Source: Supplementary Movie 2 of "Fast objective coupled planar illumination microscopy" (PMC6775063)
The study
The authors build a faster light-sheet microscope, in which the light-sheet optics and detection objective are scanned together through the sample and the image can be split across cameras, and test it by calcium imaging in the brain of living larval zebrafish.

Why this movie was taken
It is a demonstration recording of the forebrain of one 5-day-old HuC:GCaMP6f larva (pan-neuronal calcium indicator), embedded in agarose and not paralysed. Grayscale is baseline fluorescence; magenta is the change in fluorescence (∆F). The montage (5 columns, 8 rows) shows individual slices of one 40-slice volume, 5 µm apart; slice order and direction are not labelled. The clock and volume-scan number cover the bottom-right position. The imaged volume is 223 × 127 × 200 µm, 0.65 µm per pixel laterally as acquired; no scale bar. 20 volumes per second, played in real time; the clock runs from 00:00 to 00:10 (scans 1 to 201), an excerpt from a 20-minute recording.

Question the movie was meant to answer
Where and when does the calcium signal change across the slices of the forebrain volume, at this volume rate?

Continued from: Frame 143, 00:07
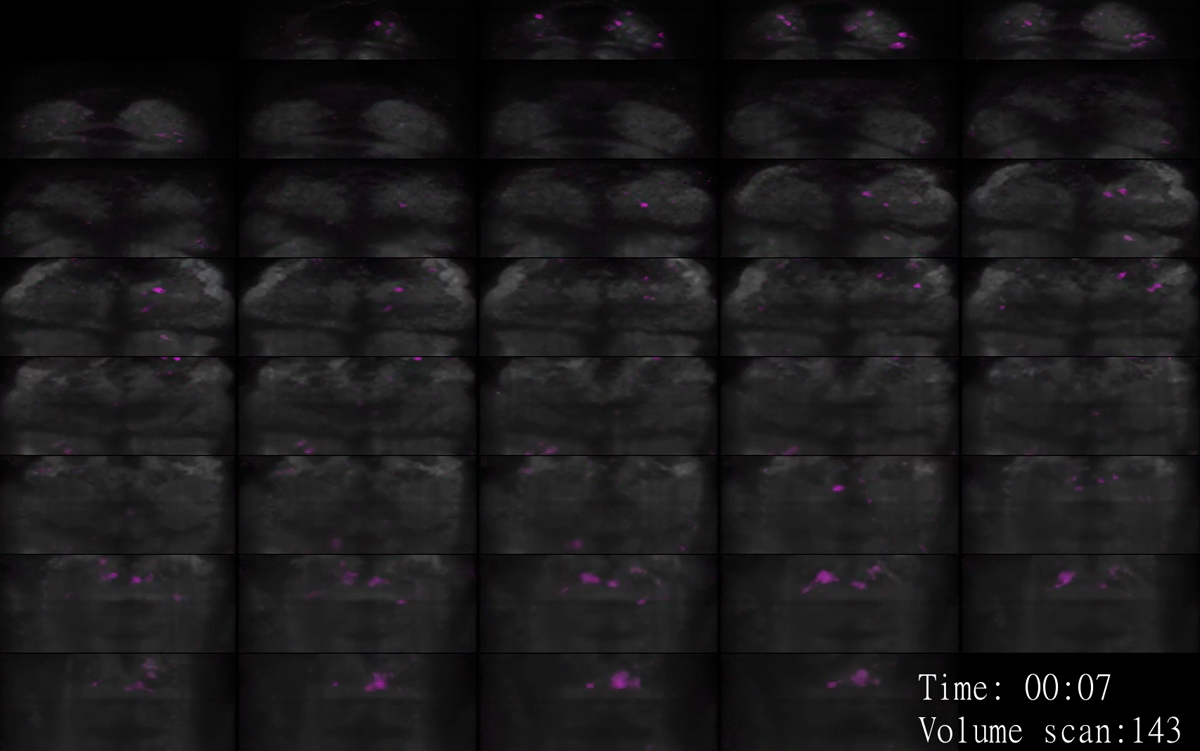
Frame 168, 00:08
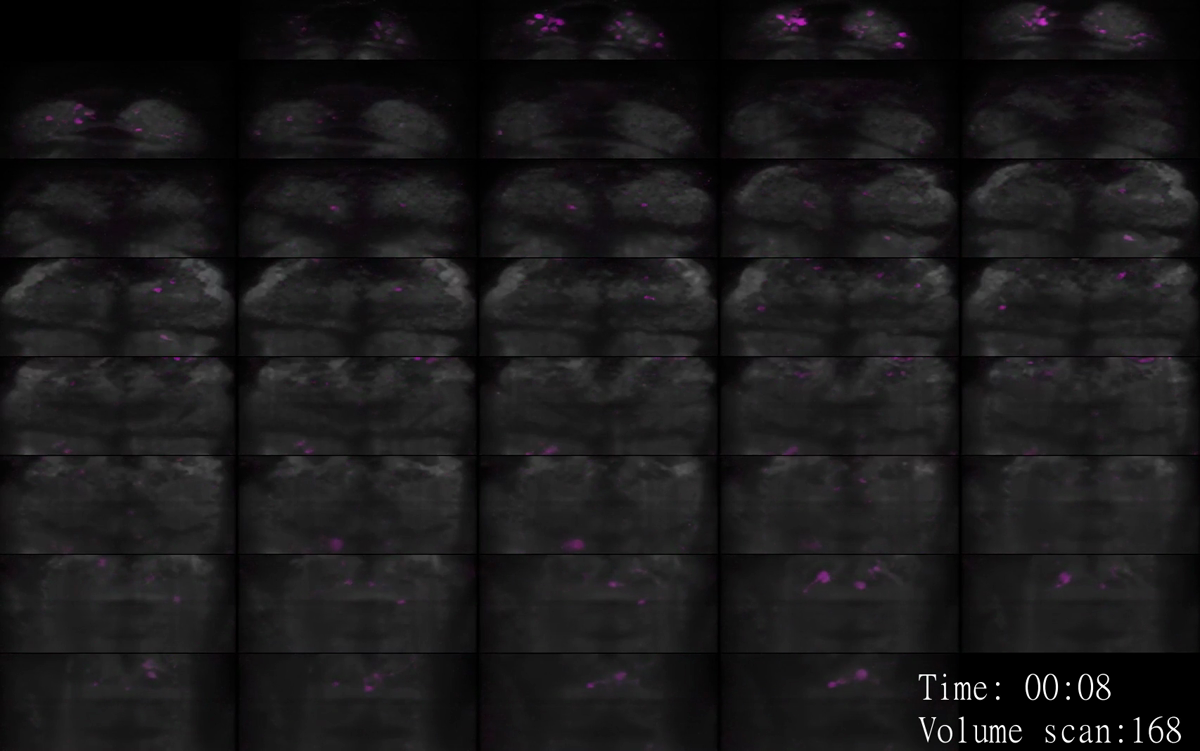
A fresh burst recruits the lobe of the first slices that had been quieter, while most of the forebrain winds down. That lobe still holds only scattered foci at 7.5 s; from about 7.7 s a cluster of soma-sized spots builds, is strong by 7.9-8.0 s, and stays bright at 8.3 s across about four slices. It includes the near-midline group that fired at about 0.9 and 2.3 s, now joined by more neighbours. Neurons at this end of the stack are therefore probably firing together, through shared input or local excitation. The other lobe's foci change far less, so the drive is mostly one-sided.

The band does the opposite. Its core shrinks steadily over more than a second, and the groups before it also fade, as expected if firing slackens and calcium is cleared. What remains in the last planes is two compact foci joined by a thin streak, which favours somata with active neurites, though a row of cells remains possible.

In the middle slices, small patches on the same side as the burst brighten briefly at about 7.9 s, nearly in step with it. A rounded patch at the field edge strengthens by 7.7 s and persists in place, favouring calcium over brief movement, but not excluding a lasting shift.

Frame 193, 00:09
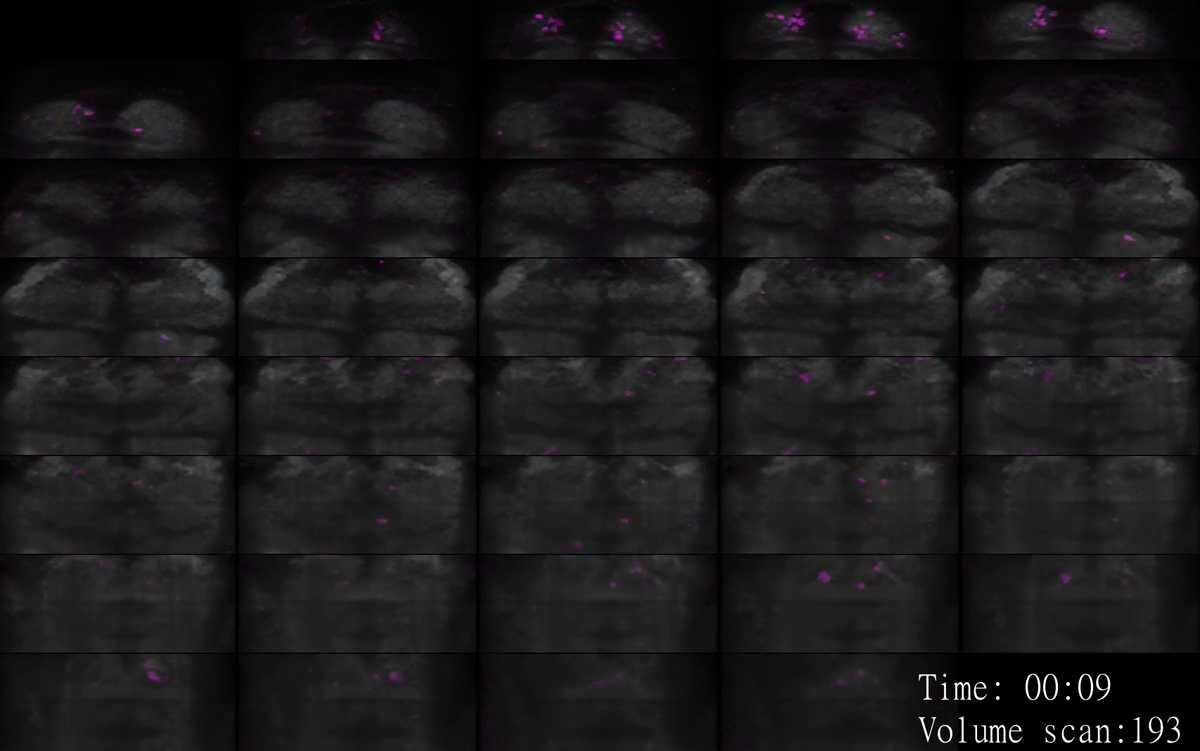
The burst in the first slices becomes two-sided. The cluster that began near 7.7 s re-brightens modestly at 8.4-8.6 s, then partly dims and resolves into separate somata. The opposite lobe gains a compact group near the midline, which climbs from about 8.5 s, levels by 8.9 s and is still bright at 9.6 s, across four or five slices. It follows the first lobe's original onset by about 0.7 s, much longer than a few synaptic delays, but it begins within a volume or two of that lobe's re-brightening. Slow build-up of excitation, a later shared input or recruitment by the second pulse would all fit.

Between this end and the band, new soma-sized foci switch on from about 9.0 s, and a larger one follows near the midline at about 9.2 s and persists. The rounded edge patch fades gradually in place, favouring calcium clearance over a lasting tissue shift.

The band's paired foci and joining streak nearly vanish in the last planes, while to one side a compact group one or two planes away brightens from about 9.0 s. Neurons there are again on separate schedules.

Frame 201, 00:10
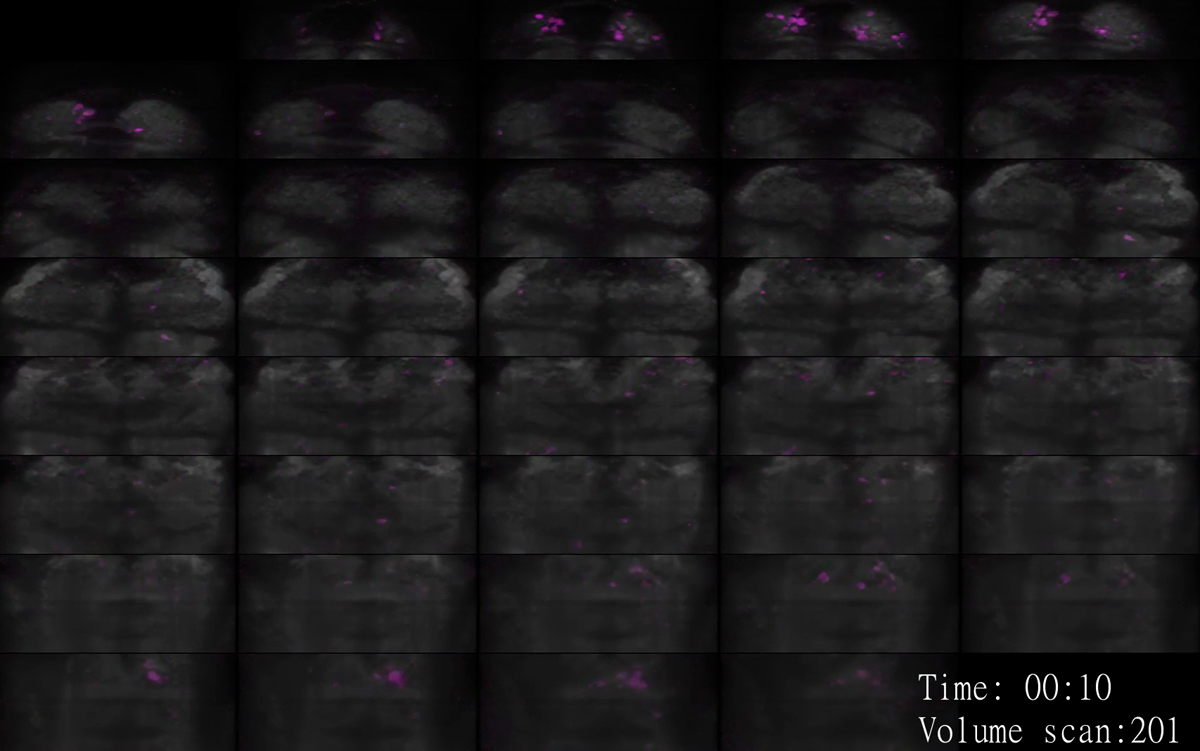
Neurons beside the band's former core grow more active just as the excerpt ends. The compact group that began to brighten at about 9.0 s, on one side of the midline, keeps strengthening, roughly tripling in its brightest plane between 9.6 and 10.0 s. From about 9.7 s it also appears one plane closer to the end of the stack, and new small foci join a few planes before it. Growth over several volumes fits firing loading GCaMP6f. The group lies roughly 15 µm to one side of the core that faded there and overlaps it little, so these are probably different cells starting up, not the earlier ones resuming.

At the other end of the stack, the two-sided burst holds, and one lobe's midline group strengthens again from about 9.75 s and reaches faintly into the next slice. Between these regions, a midline focus and its counterpart one plane away dim, as calcium clearance predicts, while a few isolated soma-sized spots appear in middle slices.

The forebrain ends far quieter than it began: the area with visibly raised calcium is about a sixth of that at 0 s. The loss is in the band and paired lobes, whereas the first slices are somewhat more active than at the start, so it is not a uniform dimming.

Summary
Most forebrain neurons in this larva express GCaMP6f. Firing admits calcium, which brightens the sensor; clearance and unbinding then dim it. The signal therefore reports recent firing, not individual spikes.

Activity was local throughout and fell strongly: the area with raised calcium at 10 s was about a sixth of that at 0 s. At 0 s, clusters lit both paired lobes and a diffuse band crossed the midline near one end of the stack; much of this faded within half a second. Around 0.7-1.0 s both paired lobes brightened, one side abruptly and the other gradually to a peak at 1.4 s, while a group in the first slices jumped on at about 0.9 s. That group fired again at 2.3 s, alongside lateral groups and an edge patch in the opposite hemisphere. A larger cluster in that hemisphere built from 3.7 s, peaked at 5.0 s and broke into separate foci by 5.9 s. From 7.7 s, neurons in one lobe of the first slices fired together, the opposite lobe joining from 8.5 s, while the paired-lobe planes became nearly silent. The band contracted to compact foci and nearly vanished from the last planes; a new group grew beside its former core from 9.0 s.

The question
The movie answers this partly. Calcium changes concentrate in the first slices, the paired-lobe slices and the band, while middle slices carry only small or brief signals. The band and paired lobes lost over 90% of their active area by 10 s, whereas the first slices gained about a quarter and held about 60% of what remained, so the decline is not uniform bleaching. Scans 1, 29 and 100 show the paired lobes and band active; scan 143 shows the lobes reduced to a few foci; scan 201 shows activity mainly in the first slices and one side of the band. The fastest onsets take two to four volumes and others most of a second, so 20 volumes per second resolves rises and decays. However, slice direction and the ∆F baseline and display threshold are not given, the grayscale baseline may not show brief movement, anatomical identities remain uncertain, edge patches are cropped, and ten seconds cannot establish rhythm or causal order.

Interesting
1. Groups across the midline are coupled variably. Both paired lobes brightened around 0.7-1.0 s with a first-slices group, and small and large groups rose together at 3.7 s, yet most later activity was one-sided and the first slices' second lobe lagged by about 0.7 s. This could mean state-dependent shared input or coincidence; confidence is low to moderate. Cross-correlating the 20-minute recording against time-shuffled data, then cutting commissures, would test this.

2. Two sites fired repeatedly. One hemisphere's cluster peaked at about 1.4, 2.9, 5.0 and weakly at 6.7 s, and a first-slices group switched on at about 0.9, 2.3 and 7.9 s. They may be recurring assemblies, though member cells varied. Confidence is moderate to high for the locations and low for shared membership. Segmenting cells and comparing membership across bursts would test it, as would photostimulating single members.

3. The band changed from broad and diffuse to compact foci, and in the last planes the centre of activity moved by about 25 µm across the band between 1 and 10 s, in steps as some groups faded and others lit. This could reflect neuropil falling silent and separate lateralised populations; confidence is low, because scattering or movement could contribute. Nuclear-localised GCaMP, a calcium-insensitive reference and paralysis would help.

